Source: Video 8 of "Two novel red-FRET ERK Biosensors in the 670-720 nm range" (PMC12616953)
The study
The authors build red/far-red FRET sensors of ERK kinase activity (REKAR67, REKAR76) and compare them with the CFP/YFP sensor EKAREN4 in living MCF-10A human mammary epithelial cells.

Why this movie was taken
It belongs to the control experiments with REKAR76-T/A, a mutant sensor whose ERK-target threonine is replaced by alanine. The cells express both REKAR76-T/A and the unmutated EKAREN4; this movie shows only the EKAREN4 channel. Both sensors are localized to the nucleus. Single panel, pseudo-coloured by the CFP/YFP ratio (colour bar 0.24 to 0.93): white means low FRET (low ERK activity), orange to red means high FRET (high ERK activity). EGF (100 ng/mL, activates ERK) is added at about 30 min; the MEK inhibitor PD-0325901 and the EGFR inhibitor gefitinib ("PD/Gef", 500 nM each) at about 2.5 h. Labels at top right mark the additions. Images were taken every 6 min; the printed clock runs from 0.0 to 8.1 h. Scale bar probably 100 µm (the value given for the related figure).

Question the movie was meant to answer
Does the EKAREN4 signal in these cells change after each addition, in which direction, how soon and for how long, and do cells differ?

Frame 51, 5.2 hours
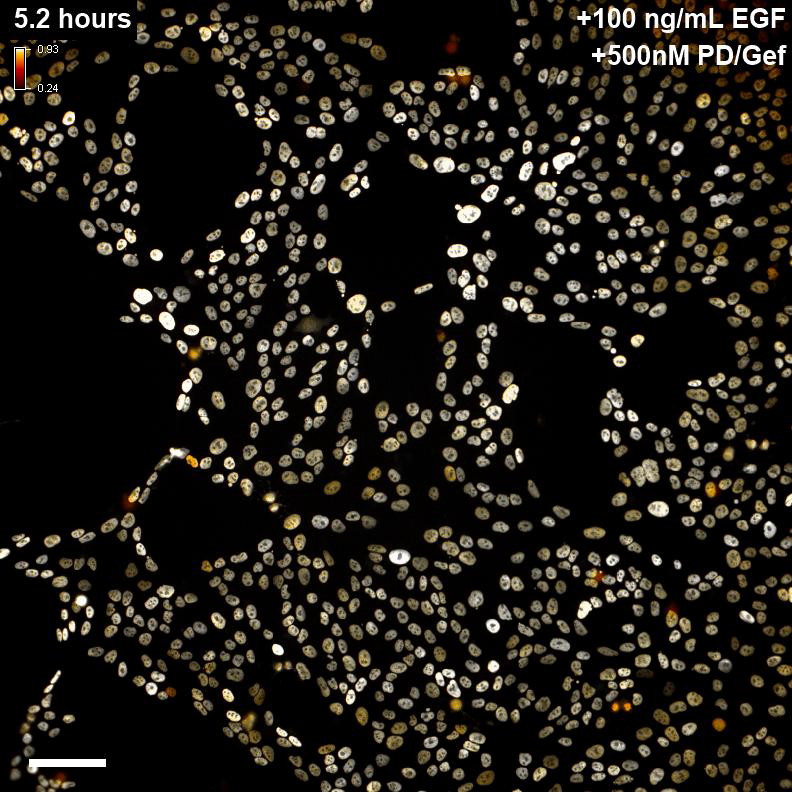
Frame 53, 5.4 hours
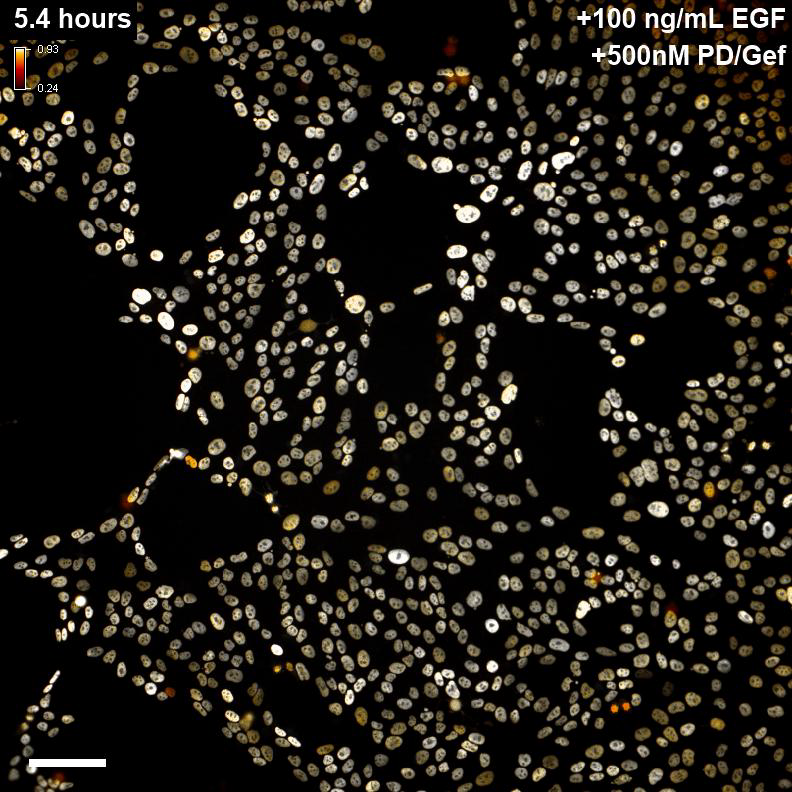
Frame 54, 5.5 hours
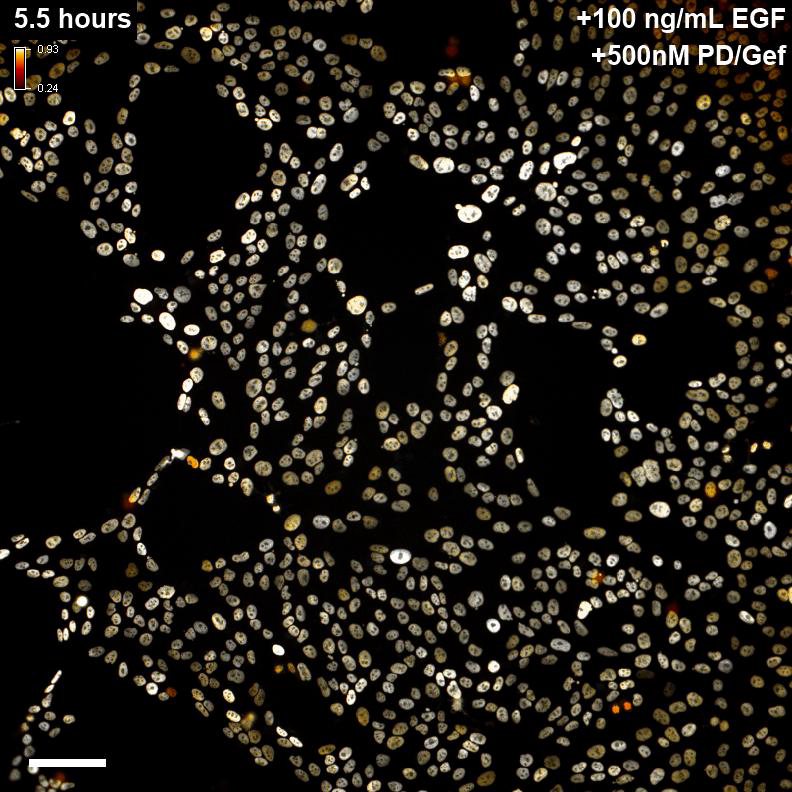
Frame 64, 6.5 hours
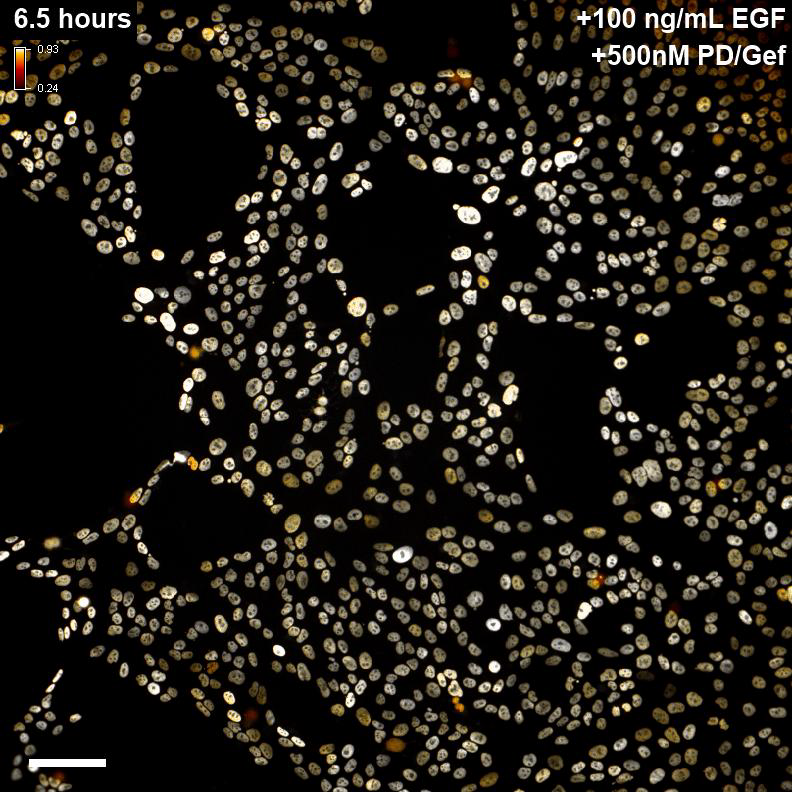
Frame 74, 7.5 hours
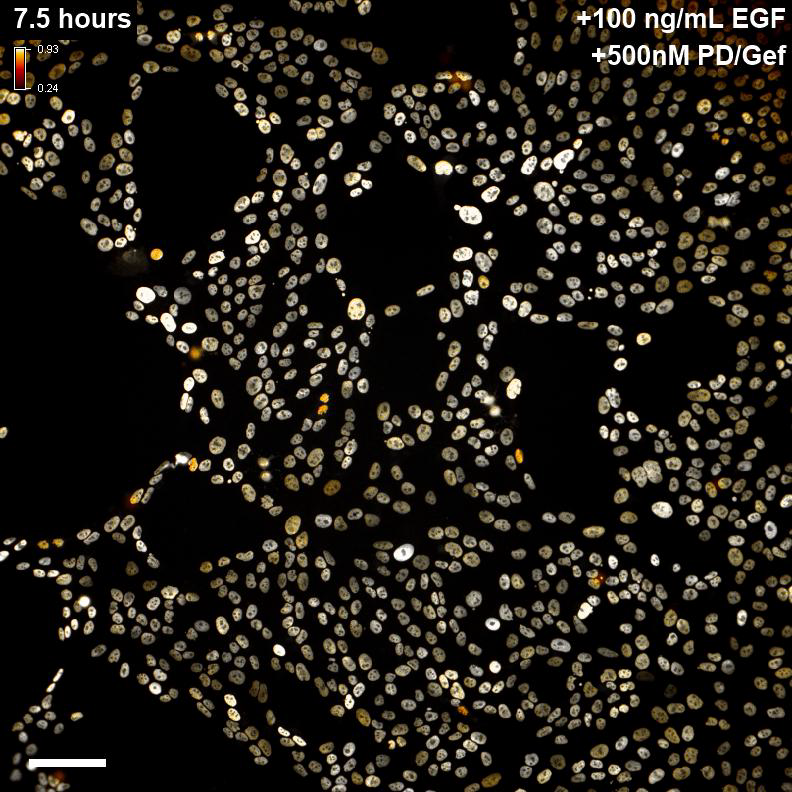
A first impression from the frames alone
Rounded cells gain sensor FRET while MEK and EGFR are blocked, and lose it just before or at splitting. Seen: several cells disperse the sensor, compact at raised FRET (for example 5.4 to 5.6 h and 6.0 to 6.2 h in the left strand), go pale, then become two bodies. Interphase neighbours stay low. Established: CDK1 is high until anaphase, and an EKAR-type sensor kept an M-phase signal under MEK inhibition in zebrafish. Inference: EKAREN4 may still be a CDK1 substrate in human cells despite redesign of this sensor family. Earlier notes report that the T/A sensor is flat through several of the same divisions, which favours phosphorylation, although its fluorophores differ.

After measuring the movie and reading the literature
ERK sensor lights up during drug-blocked cell division
With the ERK pathway blocked by drugs, all 24 dividing cells we picked out by shape still switched their ERK sensor partly on when the nucleus dissolved and off again around splitting, probably because a cell-division enzyme, possibly CDK1, acts on the sensor.

Untested first: nothing here blocks CDK1 or measures pERK or phosphorylation, so the kinase is inferred.

A dividing MCF-10A cell dissolves its nuclear envelope, spreads the nuclear sensor through its body, rounds up and splits. The first reader noticed such cells turning amber (high EKAREN4 FRET) although MEK and EGFR are blocked, then pale around splitting. This is correct.

Divisions were sought without colour. All 24 found, in four of four EKAREN4 movies, show the shift: median 0.092 on a 0-1 colour scale, smallest 0.065. Of 586 random nuclei, 3 reach 0.065, and all 3 proved to be dividing. The search missed at least three divisions. The signal is about a quarter of the EGF response. It begins as the sensor disperses; half is gone a median of 6 min before two bodies are visible, and by the split frame in 22 of 24.

Is it phosphorylation or the optics of a round cell? The reader noted that the T/A sensor's fluorophores differ from EKAREN4. Video 3 closes much of that gap, since intact REKAR76 has the same fluorophores as REKAR76-T/A. In 3 of 4 divisions intact REKAR76 shifts toward high FRET beyond the 99th percentile of interphase nuclei in its movie; no T/A cell of 10 passes the 95th (p=0.004, or 0.012 without cells near the white end). Against this, one REKAR76 division does not respond, the groups are small and nearly all from one movie each, and T/A is not strictly flat: 8 of 10 drift the opposite way. Division therefore does alter the red ratio, but in the wrong direction to produce the finding.

A mitotic kinase that does not need MEK or EGFR thus probably acts on the threonine. CDK1 fits by timing and by this sensor family's history; other mitotic kinases, reduced phosphatase activity or drug-resistant ERK are not excluded.

One point was missed: 8 of 44 daughter objects turn orange again, mostly 25-55 min after splitting, and 7 recover (pictures). The cause is untested, and CDK1 does not obviously explain it.

The paper says the redesign 'nearly' removed the CDK1 response and does not report mitotic cells in Figs 1-3 or S1, although one bump in S1H could be a division. The nearest paper opened, PMC6337290, shows an M-phase signal surviving MEK inhibition with an earlier sensor in zebrafish. The original EKAREN4 paper could not be read and may show the residue. This is a well-supported new case of a known weakness; users should mask divisions in single-cell traces.

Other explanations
1. Optical effect of rounding or dispersal (about 7%). For: coincides with shape change; T/A ratio does shift. Against: T/A shifts the opposite way in 8 of 10; the EKAREN4 signal fades while cells are still round; intact REKAR76 responds in 3 of 4. Rounding without mitosis was not measured.
2. Real ERK activity escaping PD/Gef (about 8%). For: pERK was not measured and the threonine dependence would be the same. Against: interphase cells return to baseline under the drugs; in zebrafish and Drosophila embryos ERK signalling falls just before mitosis (PMC7615346).
3. Another mitotic kinase, or a general fall in phosphatase activity (about 15%). Fits timing and threonine equally well; not separable here.
4. Mixing with cytosol at envelope breakdown. Could start the signal; half-recovery mostly precedes visible daughters, so unlikely to end it.
5. CFP/YFP photophysics or pH (about 3%). Does not explain intact REKAR76.

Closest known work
Nearest opened: PMC6337290, zebrafish embryos with an earlier ERK FRET sensor; M-phase-entry signal survives a MEK inhibitor and CDK1 is suggested. Same: MEK-independent M-phase signal. Differs: embryo, no paired T/A sensor; the passages read do not describe a sensor redesigned against CDK1.
PMC7615346 (opened): ERK-KTR responds to CDK1; modified version does not; ERK signalling is erased at mitosis. Differs: translocation reporter, embryos.
PMC12616953 (source, opened): cites Ponsioen et al. 2021 for the CDK1 fix. That primary paper was not found in the open search, was not read, and may already show the residue.
PMC12706509 and PMC3926607, opened by keyword: reference-list hits only.
Left as new, as far as searched: the residue in the redesigned EKAREN4 in MCF-10A under MEK plus EGFR block, and its loss in the T/A red sensor.

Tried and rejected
First segmentation run gave no output and was rewritten. Cells with red intensity of 60/255 or less were left out of the red-sensor groups: 4 in Video 8 (three with almost no red signal, one dim at 39), 2 in Video 6, 1 in Video 4. Split frames for Video 4 y210 and y230 were set by eye (53, 66). One Video 2 cell (y648) lacked its own baseline, so neighbours were used. The 3 high outliers among random nuclei were inspected and are divisions; the 3 others at 0.05 or above include one division, one nucleus beside the printed label and one slow non-dividing drift. The reading 'T/A is flat' was corrected: on the raw ratio it drifts the other way in 8 of 10. Cell death was set aside: dips precede splitting and nearly all daughters return toward baseline. Non-mitotic rounding was not measured. Searches for the primary EKAREN4 paper and for post-mitotic ERK pulses gave no direct match.

